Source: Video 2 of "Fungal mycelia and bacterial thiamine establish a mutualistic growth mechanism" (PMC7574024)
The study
The authors grow the fungus Aspergillus nidulans together with the bacterium Bacillus subtilis, and use live imaging, mutants, transcriptomics and metabolite measurements to test whether and how the two affect each other.

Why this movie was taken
It is part of the basic description of the co-culture on minimal agar medium, at the scale of single bacteria and a hypha. Bacteria carry a green fluorescent protein (ZsGreen, made constitutively from a plasmid), which marks the cells and is not an activity sensor. They appear to be the motile control strain (168 background); the caption names no mutant. The hypha is unlabelled and is seen by DIC in the first image only; later images show green fluorescence alone. Single panel. A clock, apparently in seconds, is printed at the upper left of later frames; total about 30 s. The caption gives 20 images/s, but the file has fewer distinct frames than that implies, so use the clock. Which end of the hypha leads to the tip is not marked. Scale bar 20 µm.

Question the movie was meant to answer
Where are the bacteria relative to the hypha, and do their positions change over time; if so, how fast and in which directions?

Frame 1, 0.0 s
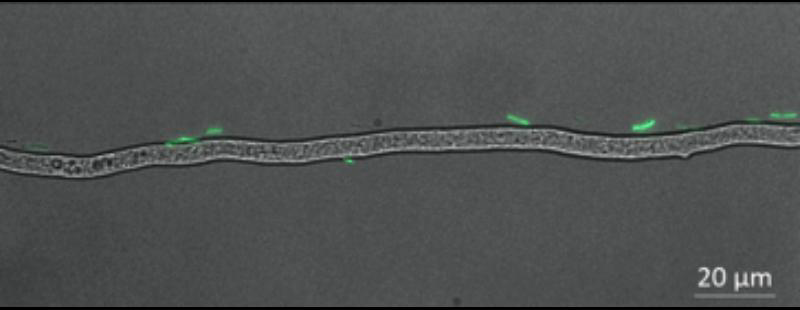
A single Aspergillus nidulans hypha and a few Bacillus subtilis cells share the surface of minimal agar here, and the bacteria are confined to the hypha's edges. The hypha is a walled, turgid tube about 6 µm wide, packed with granular cytoplasm and with round, vacuole-like bodies in one stretch. It extends at its tip, which is out of view, and growth would be negligible over 30 s. A small bump on one flank could be an early branch, but that is a guess.

B. subtilis swims with rotating flagella, typically at tens of µm/s in liquid (PMC9069135), but needs a continuous water layer to do so. In other systems, bacteria swim in a liquid layer held around hyphae (PMC5780524). Such a film probably exists here, though DIC does not show it directly.

Constitutive ZsGreen marks roughly eight rods or short pairs, several about 5 µm long, and one end-to-end doublet is probably a dividing or newly divided pair. Nearly all lie within a few µm of the wall, mostly along one flank, while the open agar is empty. Fainter cells are probably out of focus. This one image cannot separate attached cells from swimmers; the following seconds test whether they move, and whether both directions are used.

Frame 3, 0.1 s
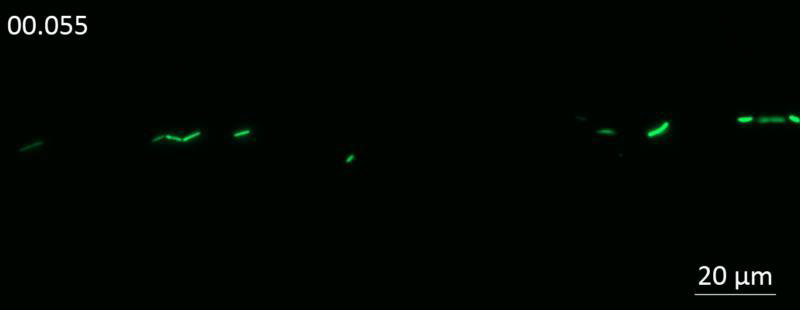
Some *B. subtilis* cells are swimming along the hypha while neighbours stay put, so at least part of this population is motile. Within the 0.055 s on the clock, three rods each shift about 1 to 2 µm, roughly 20 to 40 µm/s, within the known range for flagellar swimming and far too fast for growth or gliding. All three head the same way, from the vacuolated stretch toward the bump end, following the line the hypha occupied. Two time points cannot show whether that direction is general.

The angled doublet, the bright curved rod and the short cell on the opposite flank do not measurably move; they may be attached or pausing. Their stillness rules out stage drift. Flow in a liquid film remains possible, if these cells are anchored. A faint cell overlapping the curved rod disappears, probably behind it or out of focus.

The DIC image's arrangement differs more. Nothing shows how long before or after the clock start it was taken, so it gives no speeds.

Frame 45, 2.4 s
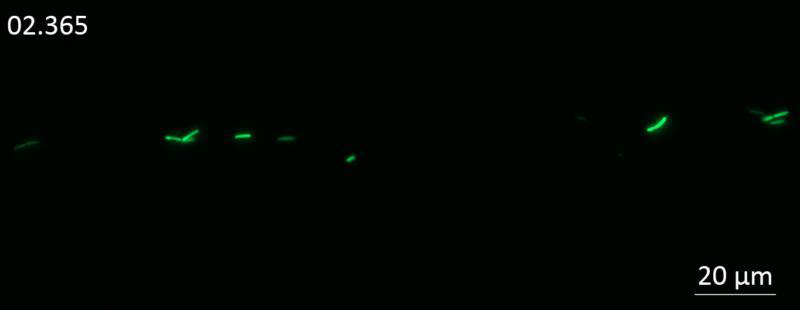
*B. subtilis* cells swim both ways along the hypha, which argues against one-way flow carrying them. A rod next to the curved cell heads for the bump end at about 40 µm/s. Another emerges from beside the curved cell and covers about 70 µm the opposite way in 1.9 s, averaging about 37 µm/s. This second swimmer is probably the faint cell that seemed to vanish behind the curved rod earlier.

A slower rod passes the doublet and the straight rod beyond it at 15 to 20 µm/s, lies tilted at 1.6 s, then apparently heads back at about 25 µm/s. A tumble, or a flagellar bundle re-forming at the opposite pole, could explain that turn.

The doublet, curved cell and short cell hold position, while the straight rod pivots slightly, suggesting attachment. Swimmers get past them along the hypha and none enters open agar, consistent with a confining liquid film. Overlaps in the cluster near the bump end prevent reliable tracking there.

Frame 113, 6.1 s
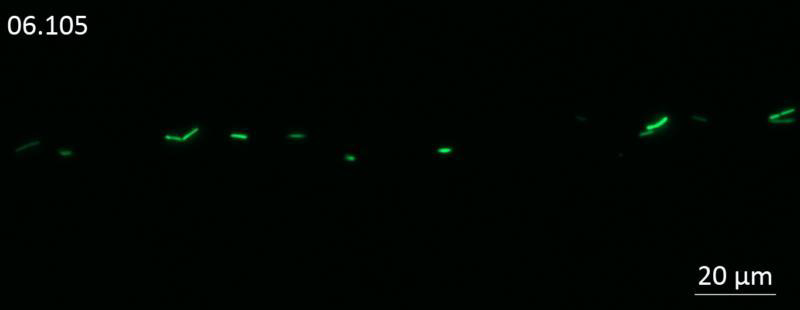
Both flanks of the hypha now carry long-range *B. subtilis* traffic, and two swimmers run nearly parallel away from the bump end. A bright short rod covers about 80 µm along the short cell's flank in 3.1 s. It averages 27 µm/s, slowing to about 12 µm/s opposite the curved cell before recovering. Along the other flank, a dimmer rod passes the curved cell and covers about 100 µm at a steadier 33 µm/s. A third follows at about 40 µm/s.

No clear long run goes the other way in this interval, probably by chance among so few cells. The speed dip suggests a brief pause, tumble or obstruction.

Not every cell runs: a faint rod leaves the bump-end cluster at only about 6 µm/s, then stops, perhaps attaching. The cluster itself resolves into a stationary end-to-end pair that swimmers pass. The short cell pivots in place, as if tethered. Beyond the doublet, the rod that had just turned back outbound turns again, heads inbound at about 17 µm/s, swings crosswise, and drifts outbound once more. A faster swimmer slips beneath it on the way out, so each cell reverses on its own account. The agar stays empty, supporting a film that guides cells along both sides.

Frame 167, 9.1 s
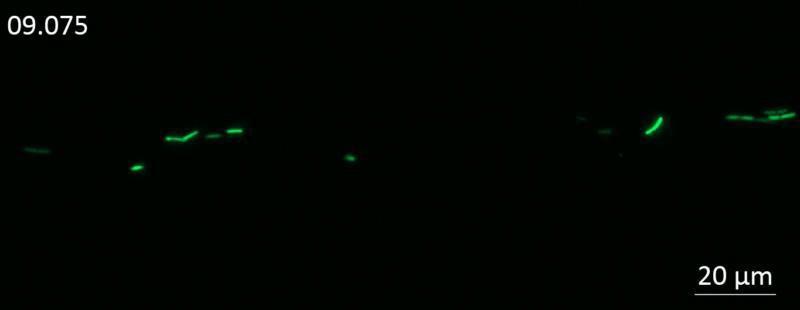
Most *B. subtilis* swimmers keep running away from the bump end, each on its own flank. The bright short rod adds about 76 µm in 3 s (26 µm/s), passing the still-anchored short cell. A dimmer rod leaves the curved cell and runs about 108 µm along the opposite flank, averaging 36 µm/s and reaching about 43 µm/s before threading past the straight rod.

Traffic is not one-way. Beyond the doublet, a small rod heads toward the bump end, turns crosswise for about half a second, then backs out at up to about 40 µm/s, as expected of a tumble in a narrow film. Near the bump end, a dim end-to-end pair leaves the stationary pair, runs about 20 µm to the paused faint rod, reverses and returns at about 18 to 27 µm/s. The faint rod was only pausing: it restarts as the pair overlaps it and slips past the curved cell, outbound at about 10 µm/s.

The curved cell pivots without travelling, probably held at one point and possibly nudged by passing cells. The straight rod also tilts and slides about 2 µm outbound, so its hold on the surface is looser. Overlaps at the bump-end cluster late in the interval leave identities uncertain.

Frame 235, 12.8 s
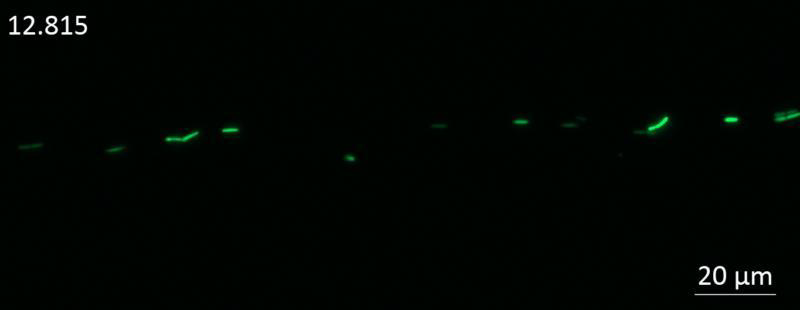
*B. subtilis* cells now reverse direction along the hypha, so each cell seems to set its own course rather than drift with the film. The dim rod that threaded past the doublet runs at about 30 µm/s to the faint cell at the far end and stalls beside it for nearly 1 s. It moves on, tilts across the hypha at the edge of view, then heads back at roughly 34 µm/s. Near the bump end, an end-to-end pair approaches the curved cell, stalls, and returns to the cluster at about 19 µm/s. Such turns fit a tumble or a flagellar bundle re-forming at the other pole, though flagella are not visible.

Speeds differ within one stretch: a faint rod creeps outbound at about 11 µm/s while another, at up to 38 µm/s, catches up with it. The faster rod slows to about 8 µm/s behind it, swings nearly upright, and turns back toward the bump end at about 30 µm/s, while the creeper carries on. This further weakens passive flow.

Most long runs still lead away from the bump end. One bright rod leaves the cluster and covers 65 µm at about 27 µm/s, and a second, shorter and brighter, follows. That bias could reflect chance or a supply of cells beyond view. The doublet and short cell remain anchored, and the agar stays empty.

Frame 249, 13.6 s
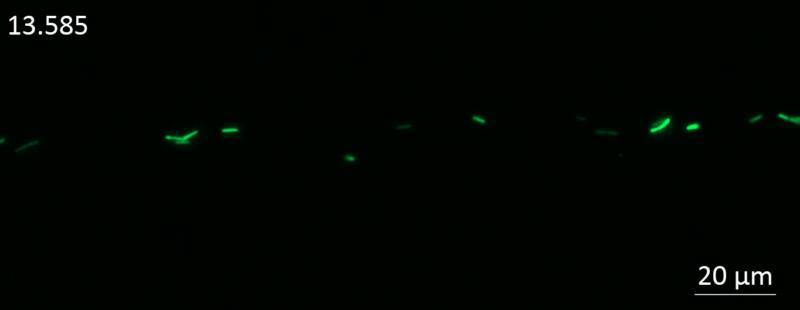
Two *B. subtilis* cells pass each other in opposite directions within a few µm beside the curved cell, the clearest evidence yet that cells propel themselves rather than ride a shared flow. One dim rod, the one that had just reversed, heads for the bump end at about 30 µm/s and reaches the curved cell. The other backs away from it at 10 to 14 µm/s.

Swimming is often interrupted near neighbours. A rod runs toward the doublet at up to about 45 µm/s, brakes sharply on arrival, then edges along its side. The short, bright rod newly come from the bump end, not the one that left along the opposite flank, slows from about 19 to about 5 µm/s as it nears the curved cell, tilting on the way. Crowding or wall contact could slow both. The next bright rod nearly stalls with no neighbour touching it, tilts, and resumes the same heading at about 16 µm/s.

A rod leaving the bump-end cluster swings crosswise within about 0.2 s, then partly back, probably a tumble. The cells remaining there pivot too. The doublet, straight rod and short cell stay put.

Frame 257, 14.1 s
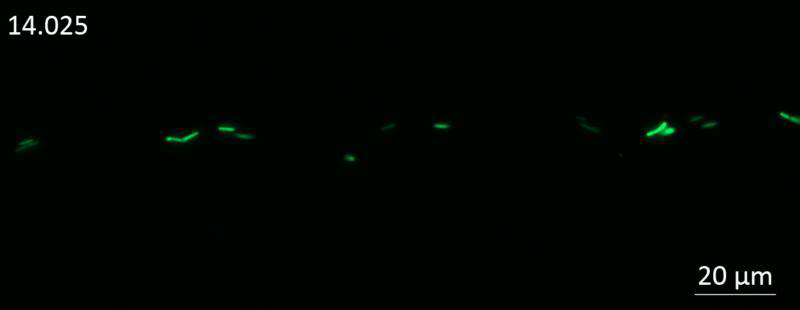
Neighbours seem to be both obstacle and stopping point for *B. subtilis* along this hypha. The rod that had braked beside the doublet sets off toward the bump end at about 33 µm/s and slips past the straight rod. A rod entering from the far end also heads that way at about 25 µm/s, then halts alongside the tilted cell there. Probably they are held up briefly in a narrow film rather than firmly attached.

The dim rod clears the curved cell and speeds up from about 15 to 30 µm/s, just as another accelerates toward it from the bump-end cluster; they close to about 3 µm in slightly offset lanes. Opposing runs now occur at several places, weakening the outbound bias noted earlier.

The bright short rod tucks against the curved cell, which shifts about 1 µm on contact, and the straight rod tilts as it is passed. This fits nudging of loosely held cells, though active pivoting remains possible. Two faint rods only creep, at 8 to 9 µm/s.

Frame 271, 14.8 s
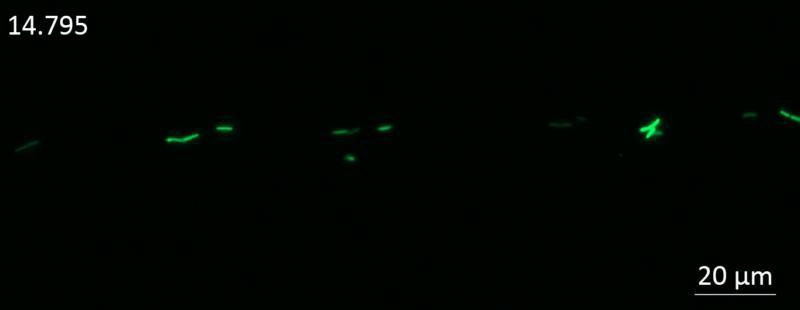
Opposing *B. subtilis* swimmers share the path along the hypha by slipping past each other: the two closing beside the curved cell pass within about 0.1 s, which supports independent propulsion. The inbound one heads for the bump end at about 29 µm/s, then nearly stops short of the cluster. The other reaches the curved cell at about 25 µm/s and slows against it.

The bright short rod is held up there too. It swings crosswise over the curved cell while advancing only about 5 µm/s, and the curved cell yields by 1 to 2 µm, so that cell is probably loosely held.

Stops are brief elsewhere. The rod halted at the far end backs out after a few tenths of a second at about 15 to 20 µm/s, so it was not firmly attached. The next bright rod swings crosswise in open film yet resumes its heading at about 20 µm/s, probably a tumble whose new direction the narrow film limits to two choices. Opposite the short cell, an inbound swimmer (30 µm/s) meets a faint one creeping the other way (12 µm/s).

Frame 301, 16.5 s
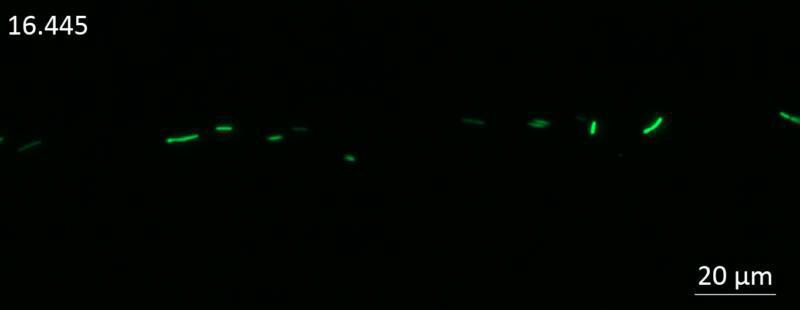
Crowding delays *B. subtilis* along this hypha but does not trap it. The dim rod slips past the curved cell at nearly 30 µm/s, nearly stalls well clear of it, then speeds up again, still heading away from the bump end. The bright short rod also works free, but averages only about 10 µm/s over 1.4 s and swings crosswise again in clear space. Touching the curved cell therefore cannot be its only brake; repeated tumbling or poor bundling of flagella is my guess.

The swimmer heading for the bump end averages about 30 µm/s over 49 µm, passing three cells going the other way before overlapping the dim rod. Cells also overtake: the next bright rod slows behind the faint creeper, shifts sideways and passes at about 29 µm/s. The film probably has room for two cells abreast.

The rod stalled short of the bump-end pair restarts and disappears there. The curved cell stays put despite the jostling, so it is anchored, if flexibly.

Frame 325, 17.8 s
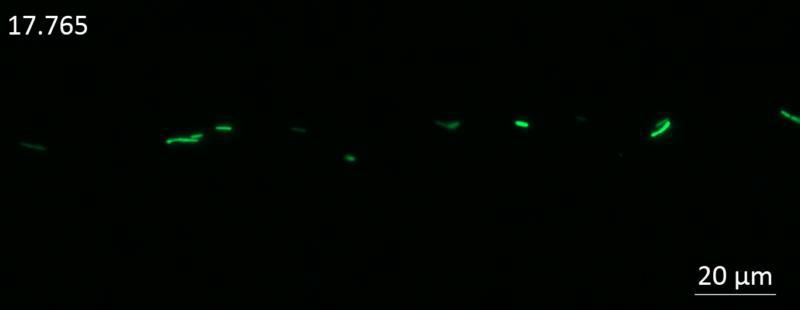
Passing a moving neighbour costs *B. subtilis* little speed along this hypha, but meeting a slow or anchored one often stalls it. The inbound swimmer separates from the dim rod, slips past the bright short rod at 30 to 35 µm/s, then stops along the side of the curved cell for at least 0.4 s. That cell shifts nearly 2 µm toward the bump end, the way the swimmer was pushing, so its hold yields; whether it springs back would distinguish a tether from sliding.

Two outbound swimmers meet the same fate. The next bright rod passes the straight rod at about 30 µm/s, then brakes against the doublet, swinging its body without clearing it. The dim rod drops from about 29 µm/s to almost nothing on reaching a faint creeper, which also slows. Wall contact, crowding or tumbling could all contribute.

The bright short rod realigns with the hypha and resumes its outbound heading at 13 to 16 µm/s, consistent with a tumble. The overtaken creeper opposite the short cell has now stopped.

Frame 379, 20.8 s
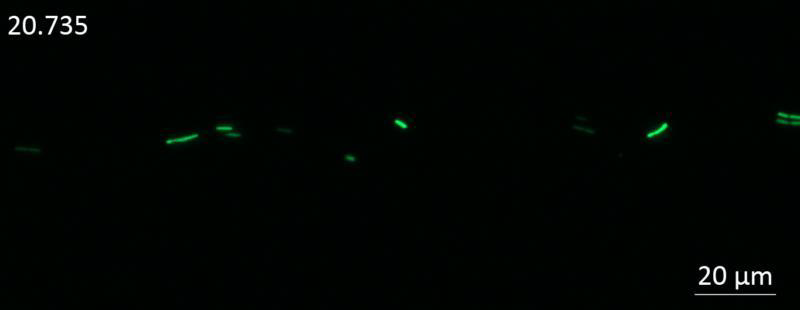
The curved *B. subtilis* cell seems flexibly tethered rather than sliding freely. Once the swimmer pressed against it breaks away toward the bump end, the curved cell recoils by about 1 µm and stays there. The freed swimmer accelerates from about 13 to 25 µm/s and reaches the bump-end pair. Two pairs later lie side by side there, though overlap hides whether the swimmer is part of the second.

The other stalls are also temporary. The next bright rod slides past the doublet, runs at about 30 µm/s, pauses beside the far-end cell, then disappears, probably out of view. The dim rod slips past the faint creeper and resumes at 22 to 25 µm/s. It slows to about 8 to 11 µm/s beside the stopped creeper opposite the short cell, then regains 27 µm/s.

Judged by its dimness and length, the creeper it met now heads inbound at a steady 11 µm/s. The bright short rod averages only 10 µm/s outbound and keeps changing tilt even in clear space, pointing to weak or unsteady propulsion.

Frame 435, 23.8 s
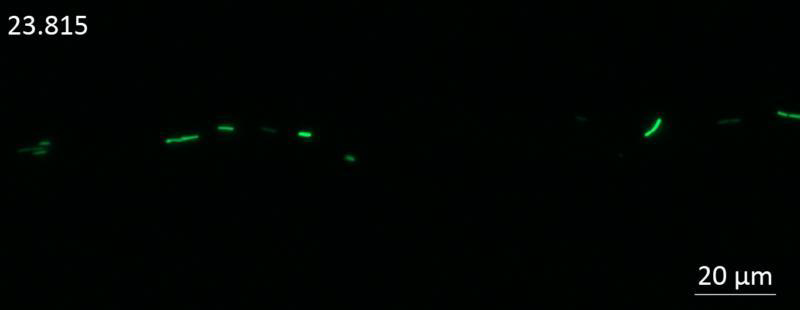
A bacterium's own propulsion, not just crowding, now seems to set its pace along the hypha. The bright short *B. subtilis* rod advances outbound at a steady 6 to 10 µm/s past the short cell while its body swings from side to side. Wobbling on a poorly aligned flagellar bundle fits better than the repeated tumbling I suggested, since it never changes heading.

The slow inbound creeper also makes steady progress. It slips past the curved cell without stopping, averaging 12 µm/s and slowing to 6 to 8 µm/s beyond it. The curved cell then pivots steeper and settles back about 1 µm, which fits a flexible tether.

The faster dim rod lingers about 1 s against the doublet, then breaks free and reaches the far end at up to 30 µm/s. Another rod enters there inbound at about 30 µm/s, halts alongside the far-end cell for about 0.7 s, then restarts at about 14 µm/s as the outbound dim rod passes it.

An end-to-end pair leaves the bump-end cluster, runs 15 µm, and reverses at about 17 µm/s well short of the curved cell, so reversal needs no visible bacterial contact.

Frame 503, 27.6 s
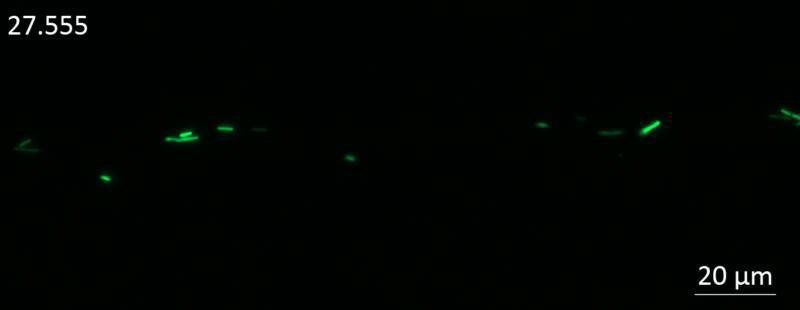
*B. subtilis* can cross almost the whole visible hypha without stopping, so meeting neighbours need not cause a stall. One rod leaves the far end, slips past the doublet, the bright short rod and other cells, and runs toward the bump end at about 18 to 45 µm/s, slowest beside the doublet and once in clear space. Tracked between frames, it covers about 120 µm at a mean of 33 µm/s.

The bright short rod reaches 12 to 16 µm/s passing the straight rod, then drops to about 3 µm/s alongside the doublet. It therefore seems a weak swimmer further slowed by contact or shared space.

A dim outbound rod stalls against the curved cell, then gets past at about 20 µm/s. Meanwhile the curved cell swings into line with the hypha and looks nearly straight, perhaps because it rolled on its tether and shows its bend edge-on.

On the opposite flank, another short rod appears near the far end and heads inbound at about 20 µm/s, so that flank also carries traffic both ways.

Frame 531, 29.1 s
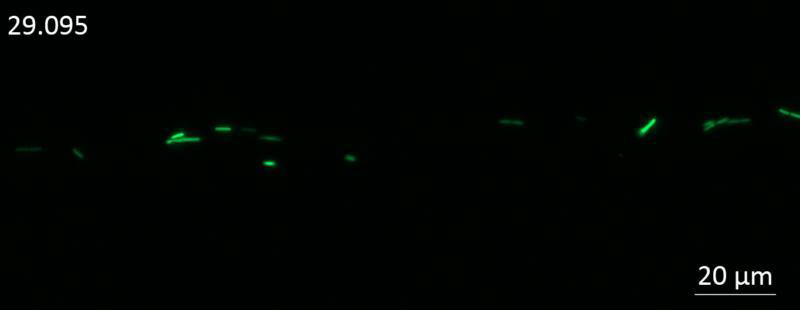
*B. subtilis* now moves along the hypha in both directions in about equal numbers, four swimmers or pairs each way, so the earlier outbound bias was probably chance among few cells rather than attraction toward one end. On the opposite flank, the short inbound rod holds 25 to 29 µm/s for about 40 µm with no neighbour in its way, which looks like unhindered flagellar swimming.

Along the crowded flank, a dim rod leaves the far end and squeezes past the doublet. If it is one cell throughout, it averages nearly 50 µm/s, the fastest run yet, dipping to about 35 to 40 µm/s at the doublet. The bright short rod, nearly halted there for almost 3 s, then creeps outbound again at about 5 µm/s, perhaps jostled free.

Another inbound rod passes the curved cell at 24 to 33 µm/s without stopping. The end-to-end pair it met slows to about 8 µm/s or less and tilts, then recovers to about 20 µm/s outbound. A second pair leaves the bump end at about 16 µm/s with a further rod behind it, and the same inbound rod is now overlapping them. The agar stays empty, consistent with a film that confines cells but leaves direction open.

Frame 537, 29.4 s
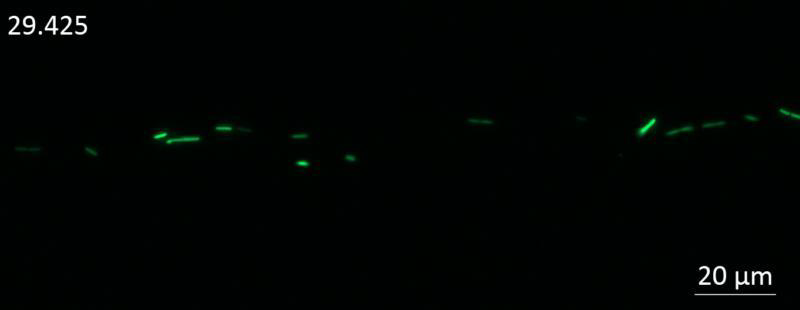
Opposing *B. subtilis* cells again slip past each other, and traffic stays about evenly matched between the two directions. An overlap between the curved cell and the bump end separates into an end-to-end pair and a rod going outbound at about 20 to 25 µm/s, and a short rod going inbound at about 30 µm/s.

The dim rod that had just been the fastest drops from about 45 to 5 µm/s in 0.3 s, swinging its body and straightening with no bacterium touching it. A tumble or snagging on the wall would fit. The rod level with it across the hypha holds 25 µm/s, so slowing is individual rather than a shared flow change.

The bright short rod clears the doublet, briefly rising to nearly 20 µm/s, which supports contact as an added brake. Near the far end, a small rod rocks as it advances inbound at about 9 µm/s, probably another unsteady swimmer.

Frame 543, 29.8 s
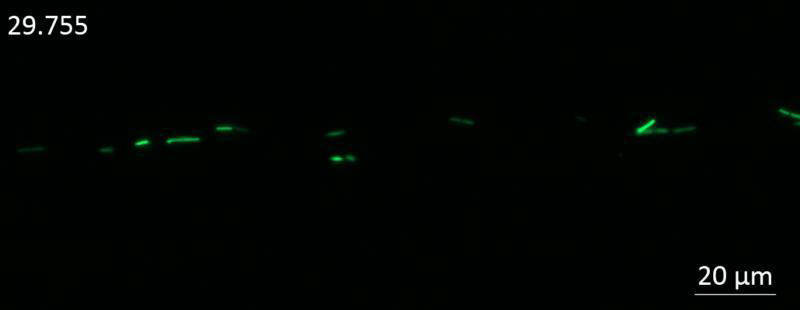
*B. subtilis* recovers fast from a stall. The dim rod on the crowded flank keeps swinging at about 10 µm/s for 0.2 s, then jumps to 40 to 50 µm/s with its heading unchanged. No neighbour released it, so a flagellar bundle re-forming after a tumble is the likelier cause, though unsnagging from the wall would look similar.

The short rod across the hypha holds 25 µm/s right up to the anchored short cell, so neighbours brake swimmers mainly on contact. Likewise the outbound pair slows from about 20 µm/s to a few µm/s at the curved cell, which tilts shallower, while the rod behind it closes in at 22 µm/s. A short inbound rod, unobstructed, reaches the bump-end cluster at about 40 µm/s.

The bright short rod, clear of the doublet, averages 14 µm/s, still below its neighbours' runs. At about 30 s, bacteria still travel both ways along the hypha and the agar remains empty.

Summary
*B. subtilis* uses the edges of an *A. nidulans* hypha as a two-way path, while the surrounding agar stays empty from 0 to about 30 s. Probably a thin liquid film held against the hypha permits swimming there, though neither film nor flagella are visible. Swimmers typically run at 20 to 40 µm/s. Runs in both directions appear by 2.4 s, opposing cells slip past each other at 13.6 to 14.8 s, and one rod crosses about 120 µm at 33 µm/s by 27.6 s. Slowing often follows contact with anchored or slow cells (14.8 to 20.8 s), but stalls and reversals also occur without contact (23.8 and 29.4 s), so each cell's own propulsion matters too. A minority do not swim: the doublet, the curved cell and the short cell on the opposite flank keep their places, while the straight rod slides about 4 µm in the first half and then holds. Apparent directional biases came and went. The hypha is seen only in the DIC image, whose resting cells match the end of the series better than its start, so that image may not have been taken first. Growth would be negligible over this time.

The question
The movie answers this clearly for this one hypha. Bacteria keep within about 3 µm of the wall line in every frame, mostly along one flank, and none is seen crossing to the other. Many change position at 20 to 40 µm/s, with creepers near 5 to 12 µm/s and brief peaks near 50 µm/s; a few stay anchored. They travel both ways (2.4, 13.6, 14.8 and 29.1 to 29.8 s), and several reverse (6.1, 9.1, 12.8 and 23.8 s among others). It only partly answers why: opposing passes argue against shared flow, but this movie has no non-motile control. The study's separate movie of flagella-less (Δhag) cells helps: they move intermittently along a hypha, essentially one way and at no more than about 2 µm/s. Slow flow therefore exists in such films, but is too slow and one-sided to explain these runs, with the caution that it is another hypha sampled every 10 s. Tip direction is unmarked, so directed movement toward the tip cannot be judged.

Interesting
1. Resting cells are loosely held. The curved cell yields and recoils (17.8 to 20.8 s), the straight rod slides, and the doublet, bent by about 30° at 9.1 s, is within 10° of straight by 29.8 s. This could reflect tethering at one point and a flexible division site; the motion is clear, its cause is not. In other fungi, lasting *B. subtilis* attachment needs biofilm matrix (PMC7798453). Test with matrix or flagellar mutants and a membrane stain.

2. One flank carries most cells. Only two swimmers use the other, one outbound until 10.4 s and one inbound from about 26.5 s; between them only the anchored short cell is visible there. The film may be wider on one side, or this may be chance. I am unsure. Test by imaging a dye in the film on many hyphae.

3. Some swimmers swing, stall and resume the same heading without contact, while others reverse. Confinement may reduce the outcome of a tumble to two directions. Moderately sure; wall snagging is an alternative. Test with labelled flagella and smooth-swimming chemotaxis mutants.

